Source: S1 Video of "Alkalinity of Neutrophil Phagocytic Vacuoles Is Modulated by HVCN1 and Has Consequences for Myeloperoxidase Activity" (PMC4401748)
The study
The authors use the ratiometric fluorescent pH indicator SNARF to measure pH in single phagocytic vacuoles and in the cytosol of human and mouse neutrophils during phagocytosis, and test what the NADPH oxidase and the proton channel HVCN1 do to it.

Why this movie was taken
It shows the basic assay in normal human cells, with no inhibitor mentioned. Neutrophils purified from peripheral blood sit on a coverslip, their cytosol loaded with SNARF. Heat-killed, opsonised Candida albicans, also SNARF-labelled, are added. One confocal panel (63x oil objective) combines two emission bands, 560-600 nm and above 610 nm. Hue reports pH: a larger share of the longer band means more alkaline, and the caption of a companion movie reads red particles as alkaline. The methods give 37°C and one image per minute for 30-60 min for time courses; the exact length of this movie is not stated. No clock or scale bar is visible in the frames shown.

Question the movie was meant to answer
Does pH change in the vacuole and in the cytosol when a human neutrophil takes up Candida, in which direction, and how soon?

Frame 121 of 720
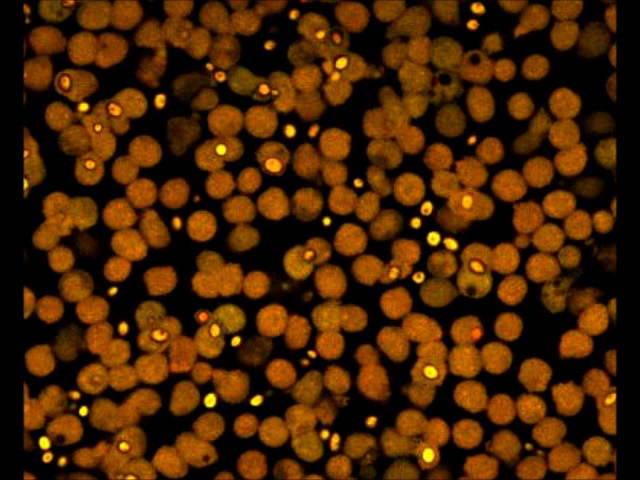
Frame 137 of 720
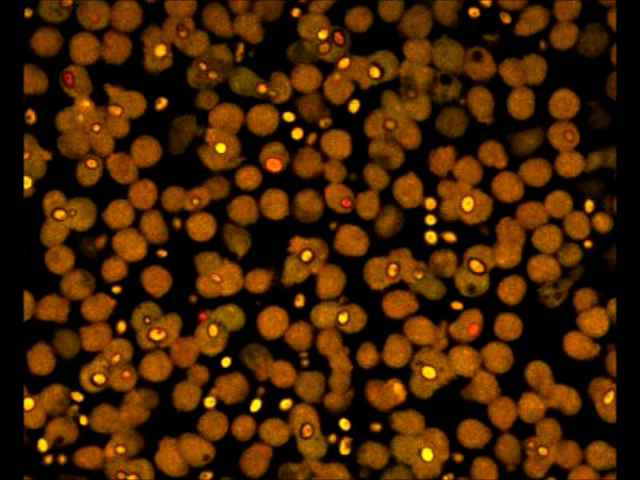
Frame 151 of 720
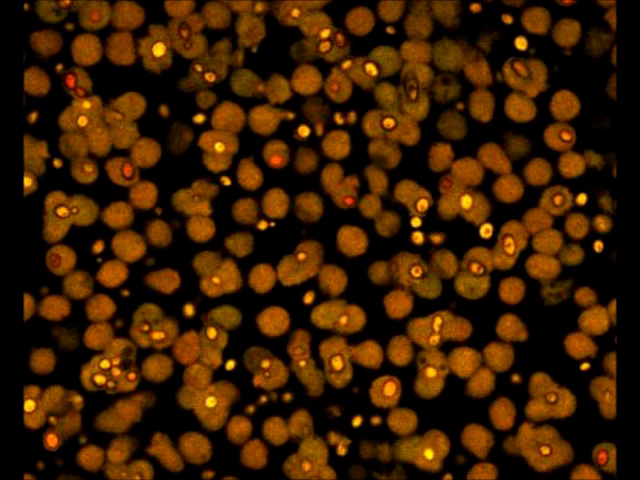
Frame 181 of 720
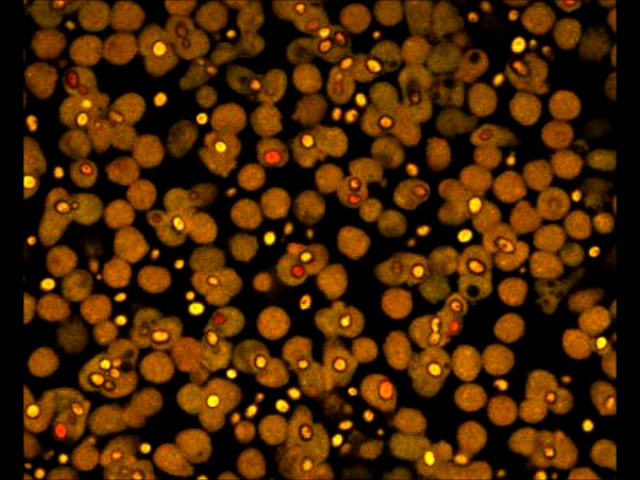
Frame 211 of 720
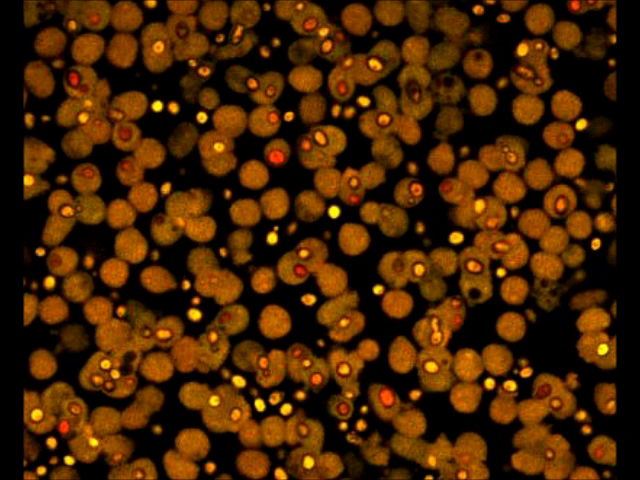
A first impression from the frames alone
'Holdout' yeast often have a dim long-band rim around a bright core, so some may be alkaline vacuoles hidden by display clipping. Seen: several engulfed yeast that my notes call non-responding have a bright core near the free-yeast ratio, with a thin, dim, more long-band border in the surrounding dark gap. Free yeast also look more long-band at dim edges, but their edges seem less strongly shifted. Inference: clipping of both bands in the core could hide alkalinisation, or the lumen may be alkaline while dye deep in the yeast lags. The apparent split into responders and holdouts, which I had put down to sealing or oxidase differences, could then be partly an artefact.

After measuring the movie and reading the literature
Red rims do not reveal hidden alkaline vacuoles
In the later part of this neutrophil movie, the reddish rims around swallowed yeast that stay yellow are about as red as ordinary dark gaps between cells (8 of 159 views above the control range), so they are mostly a display effect and not a sign of hidden alkaline vacuoles.

Human neutrophils swallow dye-labelled Candida, and the yeast turns from yellow towards red as its vacuole becomes alkaline. Some swallowed yeast stay yellow. The first reader saw thin reddish rims around these holdouts and asked whether they were alkaline vacuoles hidden by clipping.

Three results speak against a pure display explanation. After DPI, rims around yellow yeast are redder than my simulation allows (27 of 43 views, about 12 yeast), although the paper puts those vacuoles near pH 6.3. Early in the main movie a small excess remains (10 of 76 views, 4 expected). The simulation also under-predicts absolute ratios. And raw two-channel data, the proper test, are not available.

The rims are visible and redder than isolated cell edges of equal brightness. But any dim pixel looks redder in this video: neutrophil edges run from 1.9 to 4.9 as they fade. Colour is stored more coarsely than brightness, so a gap with coloured objects on both sides takes on their hue. The fair control is a gap between two neutrophils, which holds no vacuole. From frame 300 on, only 8 of 159 holdout views (about 76 yeast) are redder than the control range; among yeast that did turn red, 48 of 95 are. Holdouts have a median of x1.08; repainting the frames in one neutral colour predicts x1.10. Gaps between free yeast and cells give x1.00 (250 objects).

If the lumen led the core, redder rims should precede redder cores. They did not: 88 tracks, rho -0.10, and the 9 that later reddened began with ordinary rims.

The clipping idea is partly right. The long band clips in over a quarter of the core in 97 of 174 holdout views; the short band essentially does not. The short band is where most of the pH change appears: in S7 Fig it falls from about 2.8 to 1.1 while the long band changes little. In S1 it stays high in holdouts (182) and low in responders (75). A strong hidden shift is therefore unlikely. A mild one is possible: engulfed cores with little clipping are redder than free yeast (1.85 against 1.68, n 38 and 21).

Seen: late rims are not specific to vacuoles. Untested: the exact cause, and the extra red after DPI. The paper plots human traces that stay near baseline (Fig 3E), so weak responders are in its quantified data. The assay's protocol already warns about saturation, and dim-edge ratio artefacts are known. Nothing biologically new remains.

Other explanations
(1) Alkaline lumen with lagging core, about 8%. For: early excess (18 of 76 raw, 10 of 76 corrected), x1.18-1.32 in one matching setting. Against: x0.95-1.16 in another; no prediction of reddening in 88 tracks; late rims ordinary; redder rims after DPI, when the paper reports about pH 6.3.
(2) Long-band clipping hides strong alkalinisation, about 5% as a general account. For: 97 of 174 holdout views are >25% clipped in R, so their displayed ratio is a lower bound. Against: the unclipped short band carries most of the pH change. S7 Fig shows 560-600 nm falling from about 2.8 to 1.1 while >610 nm stays about 2.3-2.6. In S1 the core short band is high in holdouts (G90 median 182) and low in responders (75; free yeast 127). A mild hidden rise is possible: luma-matched, <5%-clipped engulfed cores are redder than free yeast (110-130 luma: 1.85, n 38, against 1.68, n 21; 9 of 38 above the free 95th percentile); at lower luma most engulfed cores are redder.
(3) Genuine weak or late responders: compatible with the best explanation; displayed ratios form a continuum and Fig 3E includes near-flat traces.
(4) Out-of-focus light or dye shed into the vacuole: could give the engulfment-linked red in S2; untested.

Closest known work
Nearest is PMC5564471 (passages opened), the JoVE protocol for this assay: exclude saturated images, measure only fully surrounded Candida. Same caution about clipping; it does not, in the passages read, discuss rims. PMC8418531 (passages opened): false ratio gradients at dim cell edges from background subtraction and small denominators; same class of artefact, but FRET sensors and not video chroma. PMC4401748 (source, opened): Fig 3E spread of traces; no rim analysis found. PMC7322130, PMC6405516, PMC7775508: search abstracts only. What is left as new: nothing biological, only a caution specific to this compressed movie.

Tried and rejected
Outer edges as sole control made rims look specific; rejected because they have colour on one side only. Strict gap thresholds found too few engulfed yeast in S2 and were lowered. One batch script gave no output. My first report used DPI persistence as near-decisive; narrowed, since post-DPI rims exceed the simulation and may have another cause. It also lacked a per-yeast count and tracking; both now run. Views repeat the same yeast, so bootstrap intervals are optimistic and distinct counts approximate. Tracks include only yeast that stay nearly still. Not testable here: raw unclipped ratios, bead registration, nigericin calibration.

